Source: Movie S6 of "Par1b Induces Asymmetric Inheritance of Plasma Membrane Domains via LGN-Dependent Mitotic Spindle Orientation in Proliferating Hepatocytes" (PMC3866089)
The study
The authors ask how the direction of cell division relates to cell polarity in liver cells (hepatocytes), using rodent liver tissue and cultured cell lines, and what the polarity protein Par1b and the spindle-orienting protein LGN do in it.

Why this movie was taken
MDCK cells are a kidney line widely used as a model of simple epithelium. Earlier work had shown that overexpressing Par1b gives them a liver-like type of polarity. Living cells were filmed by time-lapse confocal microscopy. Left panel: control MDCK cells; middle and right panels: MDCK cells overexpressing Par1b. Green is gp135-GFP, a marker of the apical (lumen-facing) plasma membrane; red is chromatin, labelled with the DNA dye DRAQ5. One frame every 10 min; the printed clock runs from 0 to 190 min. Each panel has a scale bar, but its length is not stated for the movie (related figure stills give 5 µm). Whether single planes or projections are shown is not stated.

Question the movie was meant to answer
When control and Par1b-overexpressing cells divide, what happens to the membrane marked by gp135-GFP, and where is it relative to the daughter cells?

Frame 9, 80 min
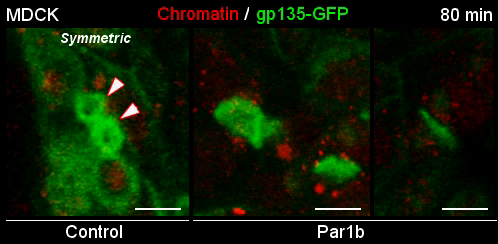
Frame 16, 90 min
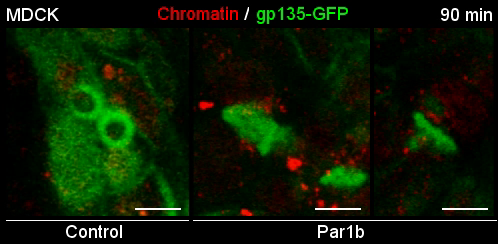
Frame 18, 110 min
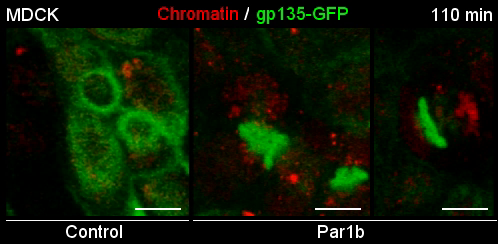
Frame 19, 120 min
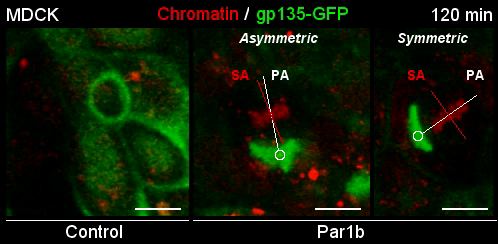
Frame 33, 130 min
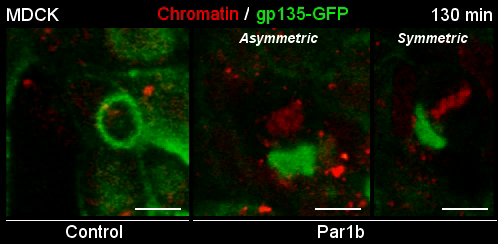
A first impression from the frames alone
It is unresolved whether the rings are apical caps, blebs or internal vacuole-like compartments. Seen: the broad band at 70 min is replaced within 10 min by two touching rings between the daughter nuclei. The rings open into smooth circles, and at 130-150 min the surviving ring encloses DNA-dye-positive specks. The authors read the domains as symmetric. Inference: smooth, round, expanding walls fit pressurised domes or blebs enclosing cytoplasm, and specks in the core favour a cytoplasmic interior. Internal apical vacuoles or a lumen with trapped debris would also make rings. These differ in topology, and therefore in what has been inherited.

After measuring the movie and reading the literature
Two apical membrane rings after kidney cell division
In the one control kidney cell shown dividing, the apical membrane marker appears afterwards as two hollow rings, more likely slices through rounded surface caps on the daughters than internal vacuoles, but the movie cannot prove which.

The deciding test, an xz view or surface label, cannot be run on this file, and everything below rests on one control division.

In that division a broad gp135-GFP band at 70 min is replaced at 80 min by two touching rings between the daughter nuclei. From 90 min their walls are closed in 10 of 10 ring-frames. The upper ring roughly doubles in radius over 60 min. Specks of DNA dye sit at a nearly fixed place in it at 130, 140 and 150 min, brighter than in 89-96% of similar discs elsewhere. So the rings and specks are real. Many frames are holds, leaving 20 time points.

The first reader's story needs two changes. The lower ring is still closed at 110 min, then absent at 120 min, where an open bright band borders a cell; the transition itself was not seen. The upper ring becomes a filled disc at 160 min.

Do these features tell a cap from a vacuole? Mostly not. In simulation, a hollow sphere and an open dome both give the measured core brightness, and both fill in near their tops. Specks have no z position. Three facts lean towards a surface cap: the rings take the place of the apical band; the upper ring's west edge is bare at 130-150 min (outside 11-14, wall 125-144); and a fixed control telophase pair in Fig 5B shows one round gp135 patch per daughter beside the midbody. 

Four facts lean the other way. The west edge is bare in only 3 of 7 frames. The lower ring has signal all around in 3 of 3 frames. Cores at 100 min are darker than south-west cytoplasm. Nuclei appear beside the rings, not beneath them. Tilted cells or projection could explain the last point, but that is inference.

The source paper already shows this cell in Fig S4B, with the rings arrowed, and counts such control mitoses as symmetric in about 80% of 82. It places control gp135 at the medium-facing surface and recorded stacks, but the passages read do not discuss topology. MDCK cells can form podocalyxin-lined vacuoles, though the example I opened followed calcium removal.

I put domed apical caps at about 63%, internal vacuoles 17%, new lumens 10%, blebs 7%, focus effects 3%. The reader is right that topology is unresolved, but wrong that specks favour cytoplasm. With one domain on each daughter side, the symmetric label for this cell is reasonable whichever is true, though equal amounts were not measured. Interest is low: an ordinary reading fits and the rings are already in print.

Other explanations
1. Internal apical vacuole in each daughter, about 17%. FOR: closed wall in 10 of 10 ring-frames, dark cores, rings beside nuclei, cytoplasm-level signal around ring 1 in 3 of 3 frames; MDCK can make podocalyxin-lined VACs; ring 1 to band could be exocytosis. AGAINST: known VACs followed calcium removal; no round precursor before 80 min; ring 0 west edge bare in 3 frames. An eccentric vacuole could still give that edge.

2. New lumen(s) at the daughter contact, about 10%. FOR: rings flank the contact; podocalyxin vesicles reach the cleavage site in 3D cysts. AGAINST: two separate rings; 2D culture with an existing free surface.

3. Discrete blebs, about 7%. FOR: round and smooth. AGAINST: ring 0 enlarges over about 60 min; blebs usually cycle within minutes (established knowledge). A long-lived bleb has the same topology as a cap.

4. Focus drift generating the shapes from unremarkable membrane, about 3%. FOR: field shift and no z record. AGAINST: two closed rings over several steps.

Noise: under 1% (ring 0 wall 2-4 times core, 90-150 min).

Non-discriminating: core green (0.22-0.36 of wall at 130-150 min) is reached by both hollow sphere and dome with wide axial blur; it does not show cytoplasm. Specks hold a nearly fixed place in ring 0 for 3 frames, so they are probably associated with it, but they have no z position and the whole field drifts together; cytoplasm, trapped debris, or material above or below all remain possible.

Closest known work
Nearest: PMC3866089 (source, opened): same cell and rings, scored as symmetric apical domains. Left over: ring topology, and their fate after 90 min; neither is established here.
PMC13547361 (opened, passages): podocalyxin-lined VACs in MDCK after calcium depletion. Same marker and a closed organelle; different trigger, no post-mitotic twin rings in passages read.
PMC4822036 (opened, passages): Rab35 tethers podocalyxin vesicles at the cleavage site in 3D cysts. Differs: 3D, vesicles.
PMC1796660 (opened, passages): ectopic podocalyxin expands apical domain and microvilli; apical expansion was shown in MCF-7 and microvilli in MDCK and MCF-7. No division.
PMC13244296 (opened, passages): MDCK apical domes after myosin II inhibition. No division result used.
PMC8016639 (abstract only): gp135-GFP MDCK. PMC2171597: not available.

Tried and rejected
Core brightness as a test of cytoplasm versus empty interior: both models fit. Specks as that test: they stay with ring 0 for 3 frames but lack z. Filling at 160 min as evidence for a cap: both models predict it. Ring 1 opening into the band as proof of surface continuity: wall still closed at 110 min, transition unseen. Membrane conservation: not used, section depth unknown. WIF-B9 movies as controls: no gp135-GFP. Black area beside ring 0 as medium: not assumed; faint DNA-dye signal lies there early, so probably a non-expressing cell (inference). Earlier draft put caps at 75%; lowered because of the counts against.

